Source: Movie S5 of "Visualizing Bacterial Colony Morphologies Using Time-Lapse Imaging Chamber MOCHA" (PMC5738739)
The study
The authors build a humidified chamber with a double-decker petri dish, in which a lower dish of water feeds the upper agar plate through a paper wick so that it does not dry out. They use it to film microbial growth on the millimetre-to-centimetre scale over days to weeks.

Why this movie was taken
It is one of several example movies, and tests whether the chamber with a macro lens can show fine morphological detail in one colony. An overnight culture of Bacillus subtilis E42 was inoculated onto rich agar in the double-decker dish and filmed from above for about 5 days. It is a single view in ordinary colour photography; there are no fluorescent markers or stains. The general protocol is one picture every 10 min, played at 33 frames/s; about half of the frames in this file are duplicates, so the exact interval between distinct frames is unsure. No clock or scale bar is visible in the frames seen, and the scale is not stated.

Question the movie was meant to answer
How do the shape, surface and edge of a single Bacillus colony change over several days on moist agar?

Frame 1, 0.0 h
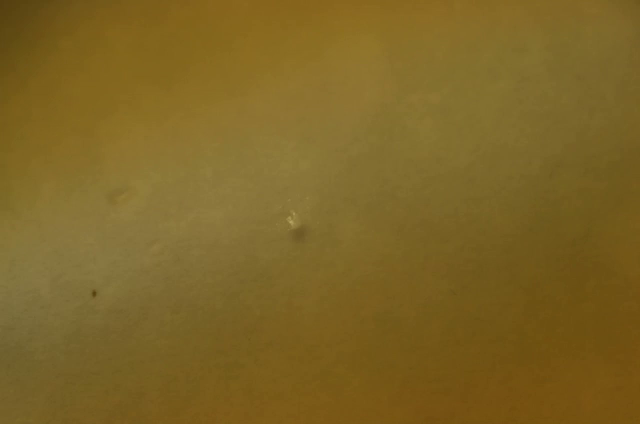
The system is a founding population of Bacillus subtilis, motile, spore-forming rods from an overnight culture, placed on rich agar that supplies nutrients from below while air supplies oxygen from above. In other B. subtilis work, cells recovering from stationary phase first rebuild ribosomes and resume division. Some then grow as chains and secrete exopolysaccharide, TasA fibres and the water-repellent protein BslA, which bind and coat the colony; others stay motile, and starving cells may sporulate. Surfactin can wet the agar and help the edge spread. How far strain E42 uses each of these programmes is not known from this movie. Because the wick keeps the agar moist, the experiment can follow for days how growth, matrix, water and nutrient depletion shape one colony's edge and surface.

At present the population has built no visible colony. The agar carries a tiny glinting bump with a shadow beside it, probably where the tip or loop nicked the gel, and a loose scatter of very faint specks around it, possibly clumps of cells or fine unevenness left where the culture drop dried. The cells themselves are far too small to resolve, and without stain only a thick, light-scattering mass will show, so they may be in lag or already dividing unseen.

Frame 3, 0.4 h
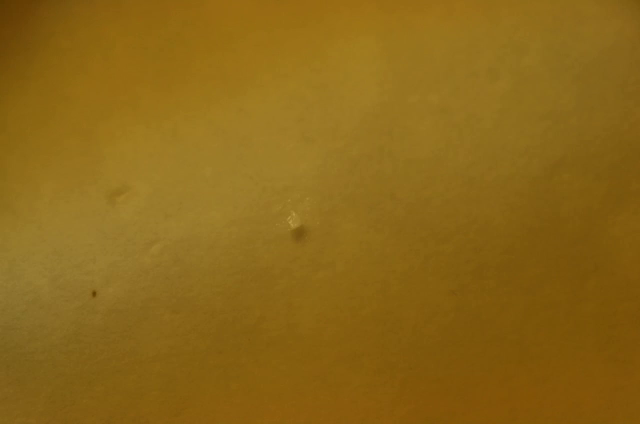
The founding cells still have not built a visible colony: the inoculation site keeps the same size and outline, and no film or rim has appeared on the agar around it. The whole field has become warmer and brighter, bare agar included, so this is a change in lighting or exposure and not growth.

About 25 minutes, if the label is right, is too short to expect more. In other work, B. subtilis in rich medium divides roughly every 20 to 30 minutes once growing, and cells from an overnight culture usually spend time in lag first. Even without lag, one doubling would hardly alter how much light such a thin deposit scatters. The cells are therefore probably taking up nutrients and rebuilding their capacity for protein synthesis, but this frame cannot tell lag from early, unseen division.

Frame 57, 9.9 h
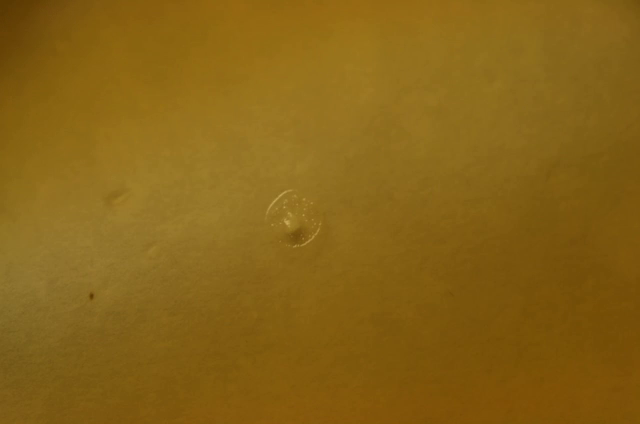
The founding cells have multiplied into the first visible colony, a nearly circular, translucent disc centred on the nick in the agar. No clear change shows until about 6.7 h. A partial rim then appears by 8.3 h, and by 9.9 h it is stronger and traces more of the circle. This delay fits lag followed by exponential growth, in which many doublings pass unseen before the layer is thick enough to bend light.

The rim sharpens in almost the same place rather than moving outward, so the population is mainly thickening within a set footprint. That footprint is probably the dried inoculum drop: in other B. subtilis work, founding cells dry into a denser ring at the drop's edge and fill in behind it (PMC9486643). Better access to fresh nutrients at the edge could add to the growth. The bright specks inside, more numerous than before, may be clumps or microcolonies, but could be glints from an uneven wet surface. No wrinkles yet indicate a stiff matrix.

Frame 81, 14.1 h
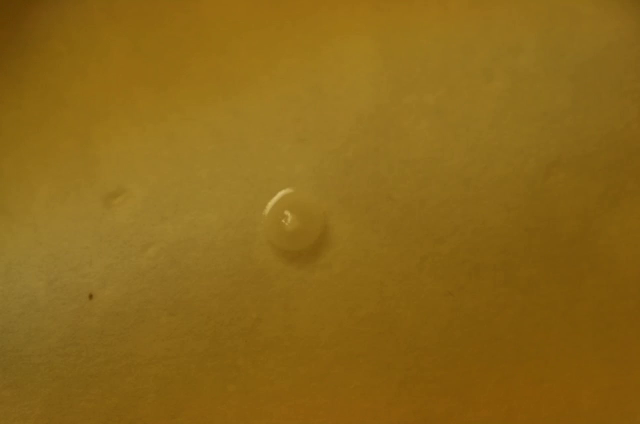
The population has piled up into a smooth, raised dome, so over these four hours it gains more in thickness than in area. The lit flank now carries one broad highlight and the opposite flank casts a soft shadow on the agar, while the edge moves outward only slightly. The cloudier body fits more light-scattering cells.

The surface changes fastest between about 12 and 13.4 h: scattered specks join into fewer patches, then vanish, leaving glints mainly at the central inoculation bump. Microcolonies probably merged into a continuous layer as cells filled the gaps, with surface tension smoothing the wet top. The specks could instead have been glints from small bumps, but their loss still means that fine relief was levelled. In other B. subtilis work, secreted exopolysaccharide draws water from agar and swells the colony, so matrix may add to this height; growth alone could also explain it. The smooth, glossy surface gives no sign yet of wrinkling.

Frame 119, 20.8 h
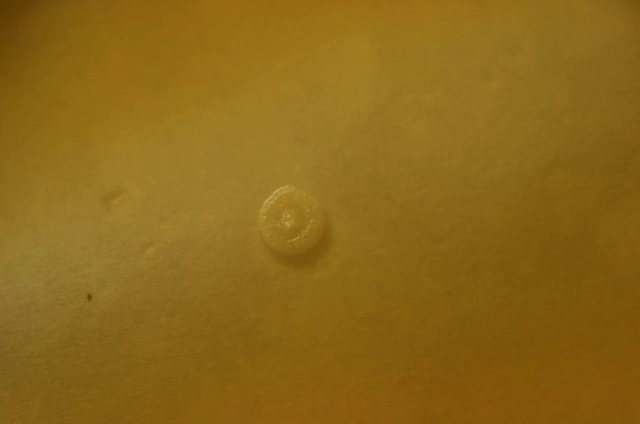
The colony is changing from a smooth, wet dome into a zoned, rough-surfaced mass, while its width grows only about a tenth. Relief comes first: from about 16 h an arc of glints appears inside the flank away from the light, where a surface must tilt back toward the lamp. This implies a shallow trough between the central bump and a raised outer ring. Cells in the ring probably grow faster on fresher agar while those inside slow as nutrients run down, though the interior could also have sunk by losing water.

Fine texture follows. The broad highlight on the lit flank splits by about 17 h, then breaks into grains that by 20.8 h cover the lit side and the trough, while the flank away from the light stays largely smooth. Surface tension no longer keeps the grained parts smooth, so the surface there is probably stiffening. In other B. subtilis biofilms, chained cells, exopolysaccharide and TasA form a stiff layer that buckles as it grows, with BslA coating it; that fits here, but simple drying of the liquid film over cell clumps could also expose grains. No large wrinkles have formed.

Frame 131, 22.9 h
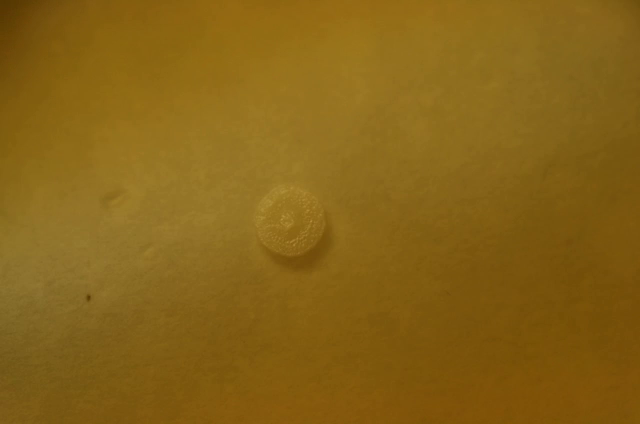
The colony's surface is roughening outward, as the outer ring changes from a smooth flank into a grainy sheet. At 20.8 h the grains lay mainly on the lit side and along the trough. They then fill the flank away from the light from about 21.5 h and reach close to the edge by 22.6 to 22.9 h, while the last continuous highlight on the lit side breaks up.

This order suggests that older material inside the ring stiffened first and the younger margin followed. Growth within a matrix-bound layer, compressed because it cannot spread fast enough, could buckle it at this fine scale. A wet film thinning toward the edge could expose cell clumps in the same order. The colony widens only by about 5%, so surface remodelling still outpaces spreading. The trough stands out less among the grains, but whether it has filled is unclear.

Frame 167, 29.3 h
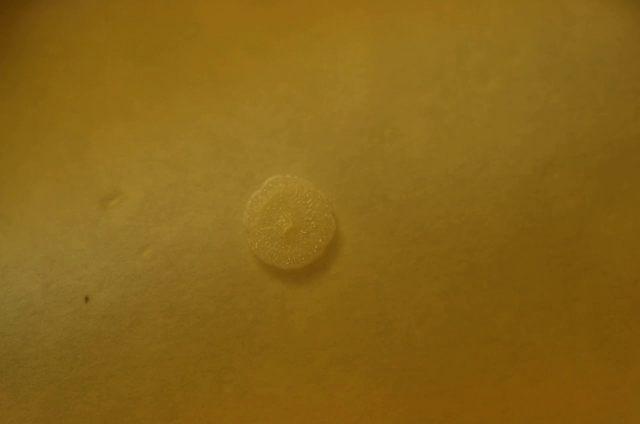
The colony has shifted from mainly roughening to spreading. Its width grows by roughly 30% in just over six hours, at a steady pace about twice that of the two hours before. Near-constant advance is what one expects if a band of cells at the rim, with fresh nutrients and oxygen, drives expansion while crowded interior cells add little. Matrix drawing water from the agar, or surfactin easing wetting, could also help push the edge.

The advance is no longer even: shallow lobes and notches appear from about 24 to 26 h, and the cleft on the lit side deepens by 29.3 h. Sectors that get slightly ahead may reach richer agar and extend their lead, or a stiffening edge may catch on the agar in places. The edge stays compact, with no thin sheet or branches to suggest swarming.

Behind it, the trough's bright arc fades among finer, lower-contrast grains, so relief there is probably evening out as material spreads. From about 25 to 27 h the inoculation bump sharpens into a few short, straight ridges meeting at angles, a first hint that the oldest surface can crease; folds away from the centre are still absent.

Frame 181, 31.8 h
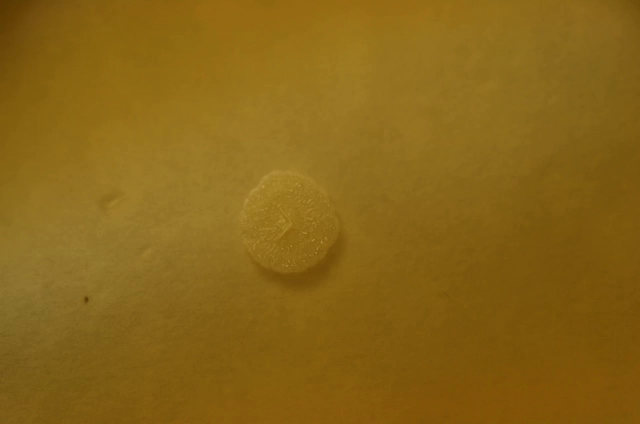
The colony's oldest, central region is beginning to fold while its rim keeps spreading. Short, straight ridges meeting at angles around the inoculation bump lengthen and sharpen gradually, reaching farther toward the lit flank by 31.8 h. Angular creases that persist and grow suggest a surface layer able to carry stress, which strengthens the case for a stiff matrix over a wet film alone. Growth squeezed by its surroundings probably buckles this layer. In other B. subtilis biofilms, local cell death beneath the matrix focuses such buckling, but death cannot be seen here; sinking or drying around the original nick could also crease the centre.

The colony widens by roughly 8%, close to its earlier linear pace, so active cells at the rim probably still drive expansion. The margin stays compact and shallowly lobed, and no wrinkles span the whole colony.

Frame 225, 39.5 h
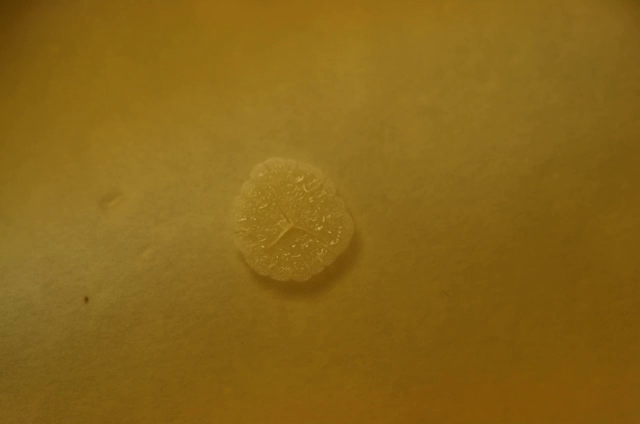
The colony's central creases are joining into fewer, longer folds, so its surface is probably behaving more like one connected sheet. The small angular ridges around the inoculation bump simplify while one ridge strengthens. A third arm, running toward the shaded flank, becomes clear between about 36.9 and 38.3 h, completing a three-armed junction by 39.5 h. A skin squeezed from several directions can relieve stress this way. Uneven growth, matrix swelling or sinking at the nick could each supply the stress.

Farther out, the fine grains give way to fewer, brighter, often elongated glints. Small wrinkles are probably merging as the layer thickens or stiffens, although liquid beads on a BslA-coated surface could add to the glints.

The colony widens by roughly a fifth, but the rim's advance slows steadily, by about a third between 31.8 and 39.5 h. Nutrients drawn down around the colony, or a stiffening, more firmly held edge, could brake a front that was nearly linear before. The rim remains smoother than the interior, probably because it is younger and less stiff, and its shallow lobes multiply into a scalloped edge.

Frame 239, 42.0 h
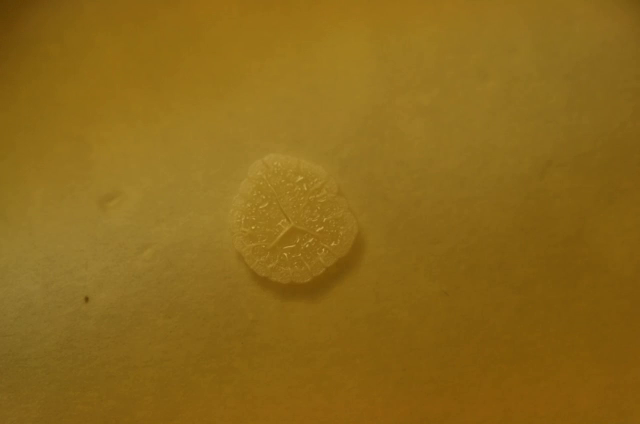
The colony's folding is spreading from the centre into the outer ring. The central arm toward the lit flank lengthens and deepens steadily, especially from about 40.8 h, and now covers much of the distance to that margin. Over the same hours, short radial creases appear or sharpen around the outer ring, several of them lining up with notches between lobes.

Radial creases relieve squeezing around the circumference, so cells and matrix in the ring are probably adding material faster than the slowly lengthening perimeter can hold. The notches may concentrate that stress, or the creases may simply be seams where neighbouring lobes press together. In other B. subtilis biofilms, the spaces beneath wrinkles carry liquid and nutrients, but no flow can be seen here.

The colony widens by only about 4 to 5%, broadly continuing its slow advance. The outermost band remains relatively smooth between creases, consistent with younger, less stiff growth.

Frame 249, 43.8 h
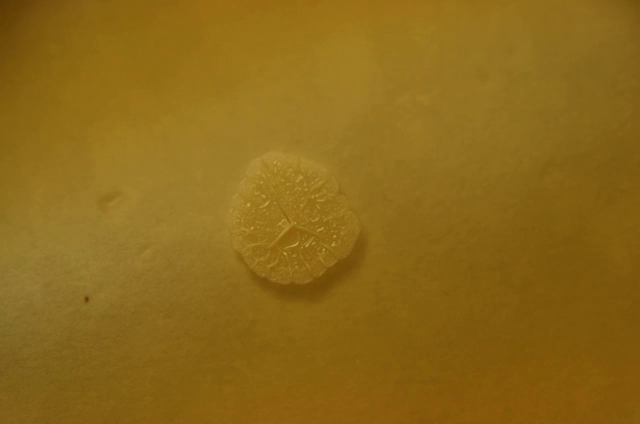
The colony's separate folds and creases are linking into a branched network. One of the three central arms, the one running neither toward the light nor toward the shadow, now continues outward as a fold that splits around small rounded patches near the margin; this is clear by 42.9 h. In the neighbouring sector, short glinting ridges merge into a longer curved fold, and nearby radial creases sharpen. Stress from the squeezed outer ring and from the centre is probably being relieved along shared lines, as expected if matrix binds the cells into one sheet. The rounded patches may be small blisters of this sheet or just areas enclosed by folds.

The arm toward the lit flank does not keep lengthening; its outer part becomes fainter, perhaps because newer folds take up the strain, though slight shifts in surface tilt could also hide it.

The colony widens by only about 3%, still slowly. One notch deepens beside a bulging lobe, so the rim probably advances unevenly.

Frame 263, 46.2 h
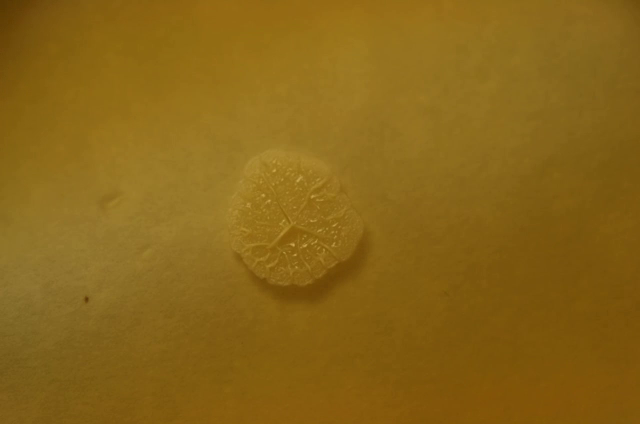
The colony's fold network is gaining a fourth main arm, so the centre and the outer ring are becoming mechanically linked in a sector that had carried only separate ridges. From about 45 h, a narrow fold can be traced from the three-armed junction to the branched ridges behind the notch that deepened earlier. By 45.9 to 46.2 h it is nearly continuous. This suggests that stress concentrated at the notch and stress at the centre are now being relieved along one line, as expected of a matrix-bound sheet. Ridges that happened to meet as they lengthened could look the same.

Radial creases on the shaded side also sharpen, while the curved ridge beside the junction breaks into smaller glints, probably because neighbouring folds now take up its strain. The outer part of the arm toward the lit flank is traceable again, so its earlier fading probably did not mean lasting relaxation.

The colony widens by only about 3%, partly at the bulging lobe beside the notch. Rim growth is still slow and uneven.

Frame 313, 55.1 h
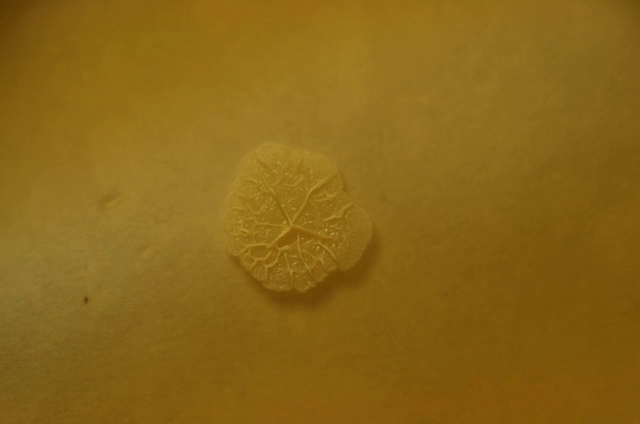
The colony's fold network is maturing into fewer, broader and more continuous ridges. The fourth arm thickens into a main fold reaching the notch. Short ridges in the outer ring join into branched folds. A fainter fifth arm, running from near the central junction between the lit-flank arm and the branched one, can be traced from about 49 h and is nearly continuous by 51.5 h. Continued growth probably squeezes a thickening matrix-bound sheet, which bends more easily along existing folds than at new sites.

Between folds, the bright glints fade steadily, most clearly from about 49 to 52 h, leaving a duller, finer texture. Small wrinkles may be flattening as larger folds take up strain; surface water loss or a maturing BslA coat could also reduce the gloss.

The colony widens by about a tenth, fastest at the bulging lobe, which now projects between two deepening notches. Its smooth, finely grained surface suggests young material. Cells there probably reach fresher agar, while the folded rim beside it may be held back by stiffness or stronger adhesion.

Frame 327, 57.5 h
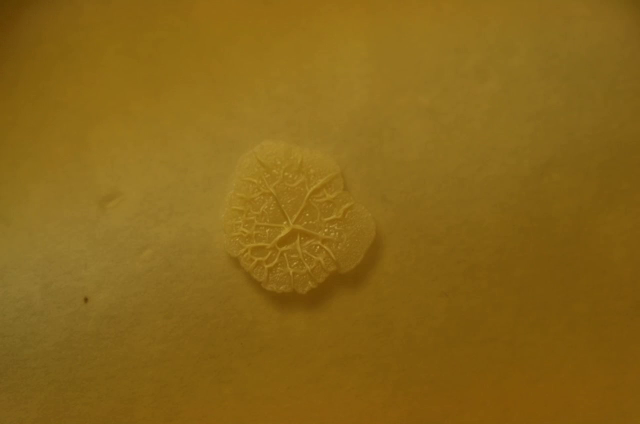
The colony is now consolidating its fold network rather than redesigning it. The main arms keep their junction and branching pattern for the whole interval, while several short ridges in the outer ring, mainly on the lit side and behind the notches, become slightly thicker and sharper. Added cells and matrix are therefore probably being taken up by existing folds, since a sheet that has already buckled along a line deepens there more easily than it buckles anew. Fixed fold positions also fit an older interior that is stiff or anchored to the agar, with little sideways flow of material.

The colony widens by only about 3%, so the rim is still growing slowly. The bulging lobe seems to advance a little more than its neighbours, though the difference is small. It stays finely grained and unfolded even though the folds behind it are well developed. Its freer outward spread may relieve compression, or its young matrix may not yet be stiff enough to buckle; this interval cannot separate the two.

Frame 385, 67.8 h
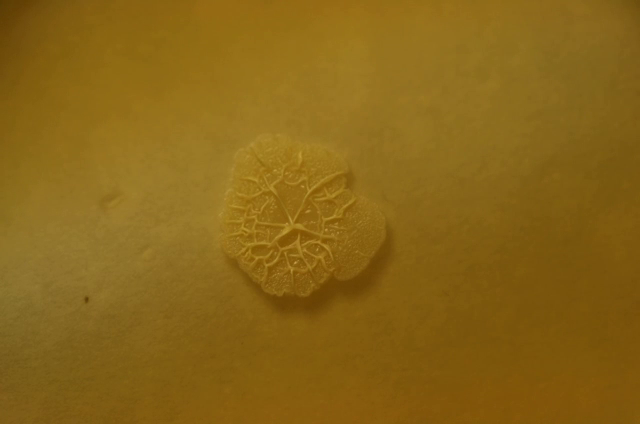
The colony's fold network is closing into cells, while the bulging lobe begins to wrinkle. Between the lit-flank arm and the fourth arm, short ridges join from about 62.6 h into curved cross-links. On the side away from the lobe, ridges thicken and enclose more polygonal patches. Folds running around the colony relieve radial squeezing, so the outer ring is probably now compressed between a fixed interior and a slow rim, as well as around its circumference. The main arms stay put, and the central sector between the two arms stays smooth, so most new strain is probably taken up farther out.

The lobe's fine grain coarsens into a pebbled mesh, with a few short creases near its margin by 66 to 67.8 h. This favours my earlier idea that its young matrix first had to stiffen, although slower spreading or drying could contribute.

The colony widens by about a tenth along the lobe's axis and 5% across it. The lobe advances roughly twice as far as the rest of the rim, so it still probably reaches fresher agar or meets less resistance.

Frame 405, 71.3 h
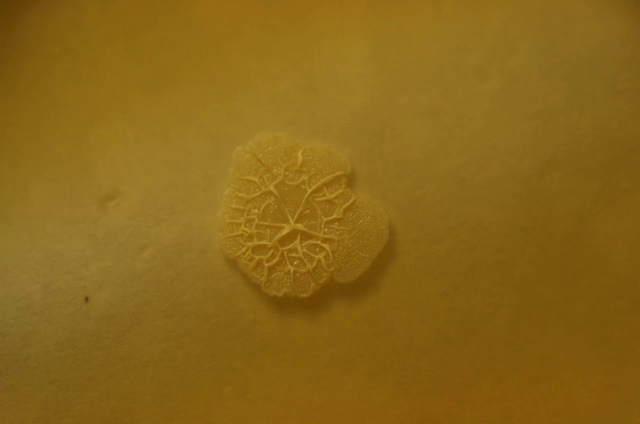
The colony is in another slow, consolidating phase, with its older body largely fixed and its youngest sector, the bulging lobe, still growing and starting to wrinkle. The central junction, main arms and enclosed patches keep their layout. Added cells and matrix there are therefore probably being absorbed by existing folds, or growth has slowed as nutrients run down; the frames cannot separate these.

The lobe changes a little more. Its pebbled texture gains contrast, with more small glints on the side nearest the old folds, and a second short crease running inward from its outer margin becomes clearer from about 70 h, beside the one already present. Creases at right angles to the edge relieve squeezing around the circumference, which suggests that the lobe's matrix can now carry stress. That modestly supports stiffening with age, although drying could also sharpen the relief.

The colony widens by only about 3% along the lobe's axis and perhaps 2% across it, so the lobe's lead over the rest of the rim is small here.

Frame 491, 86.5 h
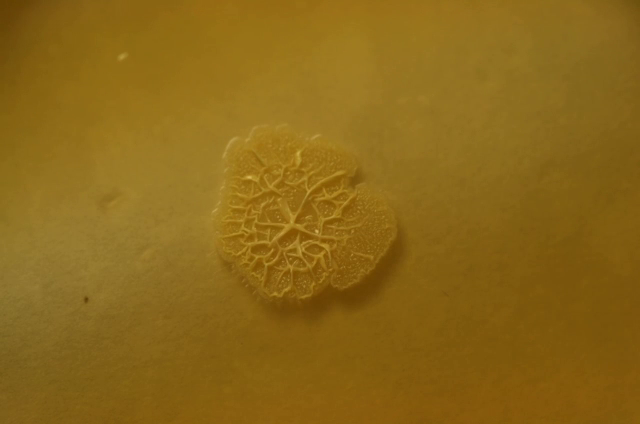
The colony is gaining a new kind of margin while the bulging lobe matures. On the lit flank, thin, translucent scallops with glinting rims become distinct by about 79 h and widen. From about 83 h, fine teeth project from the shaded margin on the side away from the lobe, and by 86.5 h a barely visible arc lies on the agar well beyond them, probably the edge of a thin wet film. The edge is therefore no longer uniformly compact. Surfactin may be drawing liquid out around the rim, with cells entering it by sliding, motility or growing chains.

The lobe's short creases lengthen and multiply, especially from about 79 h, and its outline becomes notched. Its matrix therefore probably carries more stress now, which strengthens the case for stiffening with age.

The centre also changes. The inner part of the lit-flank arm broadens from about 78 h, and near 82.5 h it becomes a wide, flat tongue that ends bluntly, cut off from its outer continuation. The fold has perhaps slumped, filled with liquid or lifted from the agar. Other main arms keep their layout while cross-links around them thicken.

The colony widens by roughly 8%. The lit flank now advances about as far as the lobe, so the lobe no longer has a clear lead.

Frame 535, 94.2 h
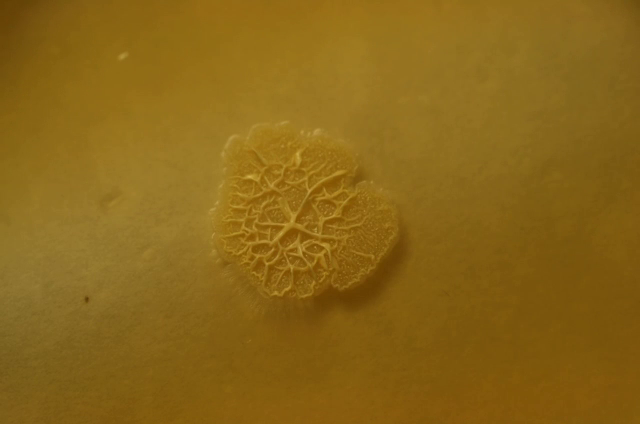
The colony is now spreading in two ways: its folded rim has nearly stalled, while a thin film and then fingers of growth spread from one margin. A faint, smooth-edged arc on the agar off the shaded margin away from the lobe becomes clear by about 88 h and creeps outward; off the fully shaded edge it lies about 40% of the colony's width out by 88.6 h and nearly half by 94.2 h. It is most likely the front of a shallow liquid layer. In other B. subtilis work, a spreading zone of surfactin emerges before swarming begins (PMC5296600), and when surfactin lowers surface tension, water floods the agar in a thin layer in which cells migrate (PMC4616241). Surface deformation of the agar could also make such an arc.

Well inside that front, the teeth lengthen into a fringe of roughly parallel strands reaching up to about a tenth of the colony's width, while the body widens by only 2 to 3%. Motile cells, growing chains or flow within the film could each build them. At about 93.8 h a first isolated bead appears on the agar beyond the strands but inside the film.

Behind this margin, the flattened lit-flank arm persists and other main folds keep their layout. The long-smooth central sector turns finely grained, and the lobe's coarse glints give way to a finer, partly lined texture. Local buckling or drying could cause either.

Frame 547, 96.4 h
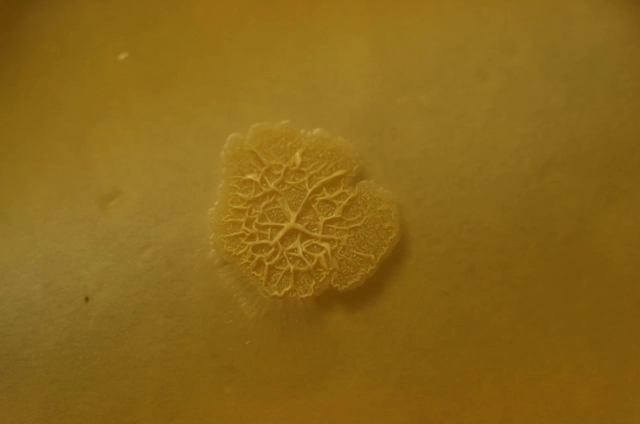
The colony is now expanding almost entirely through its thin film and fringe. The compact body shows no measurable widening and keeps its folds, while strands on the shaded margin away from the lobe lengthen gradually over the two hours, by perhaps a third. The fringe also becomes clearer farther around the margin, on the side away from the lobe, where separate fine strands fan outward. Ahead of them the film's faint edge creeps on by a few per cent of the colony's width.

The bead that appeared earlier brightens, and a few others join it on agar that the film has already crossed, with a clear gap between them and the strands. Cells must therefore have travelled beyond the visible fringe, unseen, and the beads are probably small groups that have settled and begun to multiply; droplets gathering in the film are a less likely alternative.

The strands stay faint, so they are probably only a thin layer of cells. Their roughly parallel course fits chain bundles pushing outward, but flow in a wet film could also split into fingers. The stalled body suggests that its matrix-bound rim is held by stiffness or adhesion, or is short of nutrients, while less bound cells escape past it. The lobe's outer margin shows no comparable fringe, although its shadow could hide a faint one.

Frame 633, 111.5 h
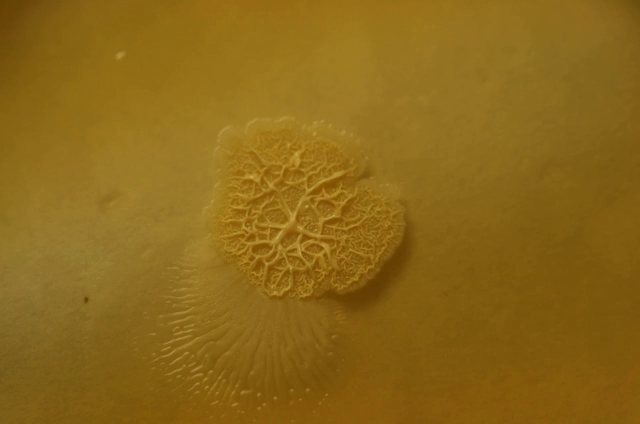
The colony has launched a fast, one-sided expansion: the faint fringe becomes a broad radial fan, while the compact body and its thin rim widen only about 5%. The film leads. On the side away from the lobe its edge speeds up after about 98 h and then runs at roughly 5% of the colony's width per hour, and from about 103 h a second film front shows off the lobe's shaded side. Strands and beads follow inside it, and by 111.5 h the fan reaches more than half the colony's width beyond the old margin.

The beads barely travel. After at most a short early drift they stay where they appeared, brighten for several hours, and are then overtaken by strands. They are therefore probably microcolonies founded by cells that the film had already carried or let swim outward, rather than moving tips. The fan becomes visible largely as this thin, hidden population thickens in place and merges into a furrowed sheet. Surfactin-assisted swarming or sliding in a wet film fits this order, which chain bundles pushed from the rim alone would not explain. Why only part of the margin opens is unclear: wetter or tilted agar, a local breach in the rim or a spreading variant could each explain it.

Meanwhile the lobe's fine texture folds into a dense ridge mesh, especially from about 103.9 h, further supporting matrix stiffening there. The lit flank's translucent scallops widen and bead at their edges, but send out no comparable fan.

